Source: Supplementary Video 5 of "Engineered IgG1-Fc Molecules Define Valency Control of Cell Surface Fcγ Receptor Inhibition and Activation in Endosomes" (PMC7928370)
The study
The authors use engineered molecules carrying a set number of IgG1 Fc domains (rFc, one; SIF1, three; PentX, five) to ask how the number of Fcγ receptors engaged affects receptor behaviour and signalling in human THP-1 monocytic cells, differentiated toward macrophages with PMA. Syk is a kinase whose recruitment to the receptor is used as the sign of receptor activation.

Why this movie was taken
It is one of three matched movies (rFc, SIF1, PentX); this one shows a THP-1 cell expressing Syk-mScarlet and treated with 100 µg/ml SIF1 labelled with AF488, a saturating dose. TIRF imaging shows mainly fluorescence at or very near the membrane facing the coverslip. Left panel: SIF1-AF488 (grey). Middle: Syk-mScarlet (grey). Right: merge, SIF1 green and Syk magenta. 100 frames, 0.120 s apart, about 12 s in all. Time since SIF1 was added is not stated for this movie. Scale bar 5 µm.

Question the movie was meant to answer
How do SIF1 and Syk behave at the adherent plasma membrane over seconds, and what is the relation, if any, between their positions?

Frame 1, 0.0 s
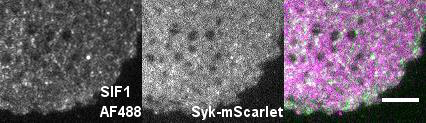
This is the adherent face of a THP-1 cell driven toward a macrophage state, a cell that reads antibody-coated targets through Fcγ receptors. When ligand gathers activating receptors, Src-family kinases phosphorylate their ITAM tyrosines, and cytosolic Syk docks there through its tandem SH2 domains and relays the signal. SIF1 carries three Fc domains, so one molecule could in principle hold up to three receptors together. The movie asks whether such small assemblies recruit Syk, and whether they move or persist. At a saturating dose, separate SIF1 molecules may compete for receptors, leaving many only partly engaged.

SIF1 is already on the cell: its signal stops at the cell margin and forms many small puncta of uneven brightness over a diffuse background, probably receptor-bound ligand in small groups. In human macrophages FcγRI and FcγRII already sit in nanoclusters (PMC5379948), so some groups may predate the ligand. Syk is much more even, as expected if a large cytosolic pool lies within the TIRF field, but two Syk puncta stand above it. One lies on the brightest SIF1 assembly, allowing for a channel offset of about 0.2 µm that the round gaps share; the other sits just outside the SIF1-labelled margin with almost no SIF1. One frame cannot establish recruitment. The lobed margin is relatively richer in SIF1, perhaps because the thin edge holds less cytosol. Round gaps about 1 µm wide are low in both signals, suggesting membrane lifted from the glass or, alternatively, podosome-like contacts that exclude both proteins.

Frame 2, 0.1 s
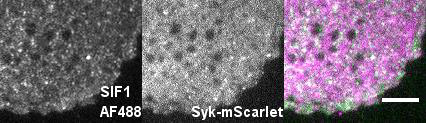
The adherent membrane shows no clear change in 0.12 s, but the interval helps separate bound ligand from freely moving protein. The brightest SIF1 punctum and many dimmer ones reappear in essentially the same places, so these are real assemblies that outlast one frame, probably SIF1 held by receptors. FcγRIIA on platelets diffuses at about 0.01 to 0.04 µm²/s (PMC9139458), and other receptors on the basal macrophage membrane at about 0.1 µm²/s (PMC7652837). A complex would then move only about 0.07 to 0.2 µm in this time, so it is too early to call them immobile.

Much of the fine Syk grain rearranges between frames, as noise would; free cytosolic Syk should cross micrometres in this time and blur into an even background. The Syk punctum on the brightest SIF1 assembly and the one just outside the margin both return, so each is probably held rather than free. At the assembly this fits local recruitment, but bleed-through from bright AF488 would look similar. The round gaps also persist, so they are lasting features of the ventral surface, though their identity remains open.

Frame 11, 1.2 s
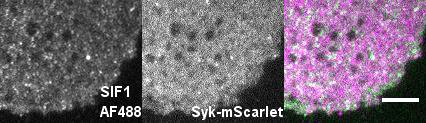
The brightest SIF1 assembly is held in place, and Syk stays with it. Over 1.1 s the assembly keeps its position to well under 0.1 µm, whereas a diffusing complex would typically have moved 0.2 to 0.7 µm, so it now counts as confined. It may be a larger receptor cluster tethered to cortical actin, or ligand in a docked vesicle or stuck to the glass. About half of the dimmer SIF1 puncta are still at their starting sites after 1.2 s, far more than chance would give, while the rest have moved, faded or been replaced. Receptor-bound SIF1 is therefore a mixture of held and changing groups.

Syk at the assembly is about 70% above the surrounding cytosolic pool and present in every frame; its flicker is no larger than noise elsewhere. This fits Syk docked in a steady exchange, although AF488 bleed-through is not excluded. Syk is also held for about 1 s at a few other sites, one of them without visible SIF1, and the punctum just outside the margin persists. The round gaps show little movement, so they are stable on this timescale.

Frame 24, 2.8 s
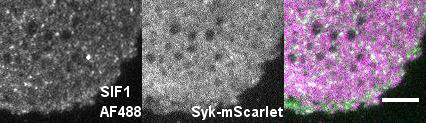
A Syk punctum just outside the SIF1-labelled margin ends its stay: it holds place and brightness from 0.0 to 2.5 s and is gone by 2.8 s. It had almost no SIF1, so it was not bleed-through and was probably not Syk docked on a ligand cluster. Its abrupt loss fits a small vesicle or membrane fragment leaving the TIRF field, release, or bleaching of a few fluorophores. Inside the cell, one Syk punctum has been held from about 1.9 s and another lasted from 1.6 to 2.6 s, both over little SIF1. Syk can thus be retained away from visible ligand.

The brightest SIF1 assembly has now held its place for about 2.7 s, when free diffusion would typically have carried it 0.3 to 1 µm, and Syk remains above the pool there throughout. Around it, about half of the SIF1 puncta seen at 0.0 s are still at the same sites, so much of the ligand is confined while the rest turns over or moves. The round gaps stay in place, and the margin stays relatively rich in SIF1.

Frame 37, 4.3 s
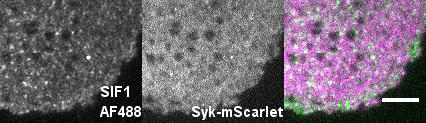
The ventral membrane remains close to steady state: many SIF1 groups stay at their sites while others turn over, without a detectable overall shift of Syk from the cytosolic pool to the membrane. The brightest assembly is still in place after 4.3 s, when free diffusion would typically have carried it 0.4 to 1.3 µm. Syk stays above the pool there in every frame without building up, which fits a fixed number of docking sites or a constant bleed-through. Elsewhere a Syk punctum with little SIF1 is held for about 0.6 s from 3.0 s, so Syk-only stays continue.

A SIF1 group between two neighbouring round gaps has been present since the start and has brightened to its strongest so far, probably as ligand-bound receptors collect in the strip between them. The gaps probably exclude ligand-bound receptors, either by lifting membrane out of the TIRF field or through a dense adhesive core; these frames cannot separate the two. The SIF1-rich patches at the thin margin show no net trend, and the edge itself neither advances nor retracts noticeably.

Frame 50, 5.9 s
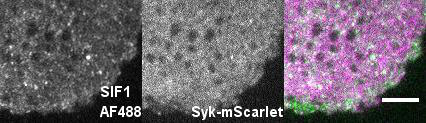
A stretch of the cell margin about 2 µm wide begins to advance, the first change in cell shape. The edge there starts to move at about 4.8 s and has gained roughly 0.2 µm by 5.8 s, while the rest of the same margin stays still. SIF1 and Syk edges move together, so cell body and membrane go forward as one, probably as an actin-driven lobe, though a raised edge settling onto the glass would look similar in TIRF.

Syk stays on the anchored SIF1 assembly in every frame, without progressive build-up. Its variation is no greater than noise, so these frames do not show Syk docking on and off. It fits a stable average number of Syk molecules on phosphorylated ITAMs, but AF488 bleed-through from so bright a spot could contribute. Another Syk punctum lasts from about 4.4 to 4.9 s near the round gaps, with little SIF1.

The SIF1 group between two neighbouring gaps persists through these 1.6 s but weakens by about a quarter, so some ligand probably leaves or bleaches. Its long stay suggests that the gaps or their surrounding cortex restrict receptor movement there.

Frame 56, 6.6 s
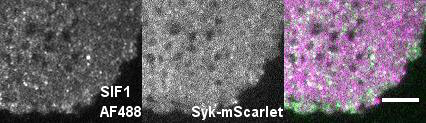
The new lobe is now in its fastest phase, advancing from about 0.2 to 0.6 µm beyond its starting edge within this 0.7 s, or about half a micrometre per second. SIF1 and Syk signals both rise in the newly occupied area, as expected when SIF1-bearing membrane and its cytosol enter the TIRF field, so this is not selective recruitment of Syk. Actin-driven protrusion is likely, but settling of a raised edge could add to the speed.

The anchored SIF1 assembly keeps its place, and Syk is above the pool there in every frame, including 6.0, 6.2 and 6.6 s. AF488 bleed-through, docked Syk, or both could give so constant a signal. A dimmer SIF1 group appears about 1 µm from the assembly at 5.9 s, where none was visible before, and stays at that point through 6.6 s. It is probably a newly confined receptor group, or ligand arriving in a vesicle, rather than one passing by. A few micrometres inside the margin, two SIF1 groups persist at their original sites, with modest Syk overlap.

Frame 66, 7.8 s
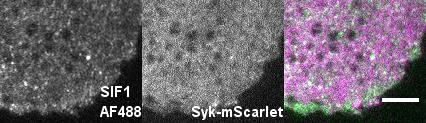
The lobe slows: its edge stands about 0.75 µm beyond the start by 7.8 s, most of that gained by 7.2 s, and SIF1 puncta now lie within it. The cell therefore holds the ground it gained rather than ruffling back.

The anchored SIF1 assembly stays in place with Syk on it in every frame. Its SIF1 peak is clipped by the display, but its fainter rim begins to weaken, so it may be losing a little ligand or bleaching. The dimmer group beside it fades by about 7.2 s, giving it a stay of little over 1 s. Near the round gaps a separate Syk punctum is held from about 7.0 to 7.7 s with little SIF1 beneath it, too long for free Syk and too fixed for noise. It could be Syk on a few unlabelled or dimly labelled receptors, or on a vesicle.

One round gap appears to keep a SIF1-rich, Syk-poor flank, but the two channels are offset by about 0.2 µm in that direction, so this flank is not evidence of separate protein zones. The SIF1 groups inside the margin persist with only modest Syk.

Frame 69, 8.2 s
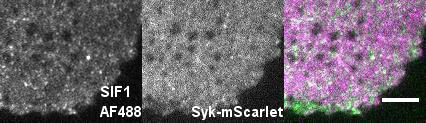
The ventral surface changes little in this 0.4 s. The anchored SIF1 assembly keeps its place, and Syk remains on it in every frame, at 8.0 and 8.2 s as at 7.8 s. Equally bright Syk grains appear elsewhere for single frames, so brightness in one frame does not mark recruitment. What distinguishes the assembly is that Syk is always there, which fits docked Syk with steady exchange, a stable Syk-bearing vesicle, or a weak, constant bleed-through from the ligand.

The SIF1 group between two neighbouring gaps briefly strengthens around 7.7 to 8.0 s and drops by 8.2 s, probably as mobile ligand visits and leaves, though noise could contribute; a weaker group remains at the site. The new lobe holds its position about 0.8 µm beyond the original edge. The gaps themselves stay put.

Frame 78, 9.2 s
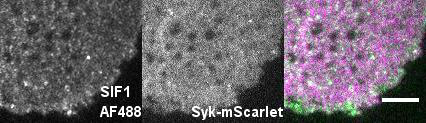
A small Syk punctum appears near the group of round gaps by 8.5 s and remains, varying in brightness, through 9.2 s while shifting only about 0.3 µm. Freely diffusing Syk would leave such a spot within milliseconds, and independent camera noise would not keep returning there, so this is probably Syk held at the membrane or on a vesicle close to it. Syk was also held at almost the same site from about 6.4 to 7.1 s, so the place itself may favour it. A lasting SIF1 group lies about 0.4 to 0.5 µm to one side, beside the punctum rather than beneath it, so AF488 bleed-through is an unlikely source. Syk on a small receptor group at the edge of that ligand is plausible.

The lobe makes its last gain and reaches about 0.95 µm beyond the starting edge, with total SIF1 and Syk in that area each up by roughly 70 to 100%. The anchored assembly keeps its place and its Syk, while the rim of its SIF1 signal is weaker than at the start. The SIF1 groups inside the margin persist under mostly diffuse Syk.

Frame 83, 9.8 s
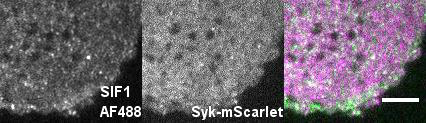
The small Syk punctum near the round gaps weakens: it is distinct at 9.4 s and drops by about half at 9.5 s, but a fainter signal stays at the same point through 9.8 s. With its appearance by 8.5 s, it has a visible life of at least 1.3 s and loses Syk in part rather than all at once. That fits a few Syk molecules held at the membrane, perhaps on a small receptor group, with some released before others. Bleaching of a few fluorophores would look the same. A second Syk punctum, nearer the margin and with little SIF1, is held from about 9.1 to 9.8 s, so such stays are not unique.

The anchored SIF1 assembly outlasts both and keeps its Syk, so Syk is long-lived at one large ligand assembly and short-lived at sites with little ligand. SIF1 groups inside the margin stay in place with some overlapping Syk over an abundant free pool. The lobe has stopped advancing, and the gaps stay put.

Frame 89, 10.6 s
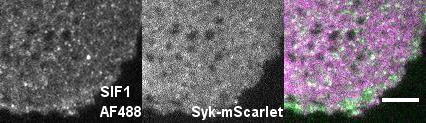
Ligand is held at many sites, not just at the brightest assembly. Two SIF1 groups a few micrometres inside the margin, about 2 µm apart, stay at nearly the same points through this 0.8 s, as they have since 0.0 s. At such lengths of time free diffusion would have carried them 0.6 to 2 µm, so they are confined, probably by cortical actin or as endocytic sites, although successive molecules held at the same spots would look similar. Averaged over time, Syk is modestly higher on the larger of these groups than on most of the surrounding membrane, which fits weak docking but also bleed-through or membrane closer to the glass.

The fading Syk punctum near the gaps is lost after about 10.0 s. Another is held from about 9.8 s at a site with almost no SIF1 and is still there at 10.6 s, so Syk-only stays keep occurring. The anchored assembly keeps its place with Syk on it in every frame. SIF1 groups beside the round gaps also remain, consistent with ligand-bound receptors lingering at gap edges. The lobe neither advances nor retracts.

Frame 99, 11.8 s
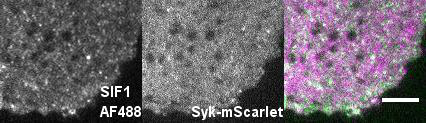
The ventral membrane nears the end of the 12 s with ligand held at many sites and most Syk still cytosolic. The anchored SIF1 assembly has kept its place for 11.8 s, when free diffusion would typically have carried it 0.7 to 2.2 µm. Its SIF1 rim is about 40% weaker than at the start, and its Syk has fallen only slightly, roughly as the surrounding pool has, so Syk is retained there without build-up. About a third of the SIF1 puncta present at 0.0 s are still at their sites, several times more than chance would give.

The two SIF1 groups inside the margin have persisted for the whole movie. One is an irregular patch some 2 µm long whose internal pattern changes, so it is probably a membrane zone that retains or collects ligand. Syk is modestly raised over it; docking, or membrane closer to the glass, could do this.

Syk puncta with little SIF1 are still retained: one near the margin from about 11.0 s onward is among the strongest, and another near the round gaps lasts from about 10.9 to 11.6 s. The membrane thus shows weak Syk on lasting ligand groups and a second, short-lived population of Syk away from them.

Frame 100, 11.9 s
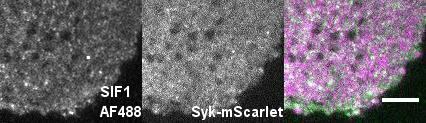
The ventral membrane shows no event in this last 0.12 s. The anchored SIF1 assembly and the groups inside the margin stay in place, as do the round gaps and the lobe that advanced earlier. Syk is still above the pool at the assembly, though weaker than usual in this frame, and the Syk punctum near the margin that began about 11.0 s is still held.

The lack of any overall Syk rise means that binding and release of SIF1 or Syk are roughly balanced on this timescale, not that the receptors are silent. Syk is modestly higher on lasting SIF1 groups when the whole movie is taken together, which is what weak docking on many small receptor groups would give. At a saturating dose, many SIF1 molecules may each hold fewer than three receptors, which would probably favour such weak docking. Without an untreated cell, the time since SIF1 was added or a bleed-through control, the movie cannot tell how much of this overlap is recruitment, or whether Syk has already peaked. Receptor activation is neither proved nor excluded.

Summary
THP-1 cells sense IgG Fc through Fcγ receptors. Ligand that gathers activating receptors lets Src-family kinases phosphorylate their ITAMs, where cytosolic Syk docks. Here SIF1 was already on the cell at 0.0 s, as uneven puncta over a diffuse background. One bright SIF1 assembly kept its place throughout, perhaps as a receptor cluster, a docked vesicle or ligand stuck to the glass, and Syk stood above the pool there in every frame without building up. Many dimmer groups were also held: about half of the first puncta were still in place at 3 s and a third at 11.6 s, including two groups inside the margin; the rest moved or turned over. Syk stayed mostly diffuse, as expected of a large free pool, but small Syk puncta were held for about 0.5 to 2.5 s at many sites, often with little SIF1. From about 4.8 to 9 s a 2 µm stretch of the margin advanced about 1 µm and then stopped, carrying SIF1 and Syk with it. Round gaps low in both proteins persisted.

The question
The movie answers this partly. SIF1 is a mixture of confined groups, one for 12 s, and changing ones. Syk is largely even, yet its position is related to SIF1 in two ways. First, averaged over time, Syk is higher on lasting SIF1 groups than on membrane beside them (pattern correlation about 0.6), most clearly at the brightest assembly, and it rises slightly when SIF1 groups appear. Weak docking would do this, but so could AF488 bleed-through or membrane lying closer to the glass. The same comparison gave only about 0.1 for the rFc cell and 0.2 for the PentX cell, which is some evidence against bleed-through alone, but there is one cell each and display and alignment differ. Second, short-lived Syk puncta, such as those at 0.0–2.5, 1.9–3.1, 7.0–7.7 and 8.5–10.0 s, had no more SIF1 beneath them than chance. SIF1 groups therefore predict a small, steady Syk excess, while the clearest brief Syk puncta form apart from them. Whether the excess is receptor activation is not settled.

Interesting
1. Round gaps about 1 µm wide stay low in both proteins for 12 s. They could be podosome cores or membrane lifted from the glass. I am confident they persist, but not what they are. Actin and vinculin labelling, with a membrane dye, would separate these.

2. Syk puncta are held for 0.5 to 2.5 s with little SIF1, one of them just outside the SIF1-labelled margin until 2.5 s. They could be Syk on small or unlabelled receptor groups, or on vesicles. My confidence is high that they are real, since shuffling the frames removes them, and low about their cause. Sparse Syk labelling, an SH2-dead mutant, a Src-family inhibitor and varied laser power would test docking, release and bleaching.

3. One stretch of margin advanced at up to about 0.5 µm/s while its neighbours stayed still. Actin-driven protrusion is likely, but a raised edge settling onto the glass would look similar. I am sure of the advance and unsure of the mechanism. Actin labelling with a membrane dye, or combined TIRF and widefield imaging, would distinguish these.

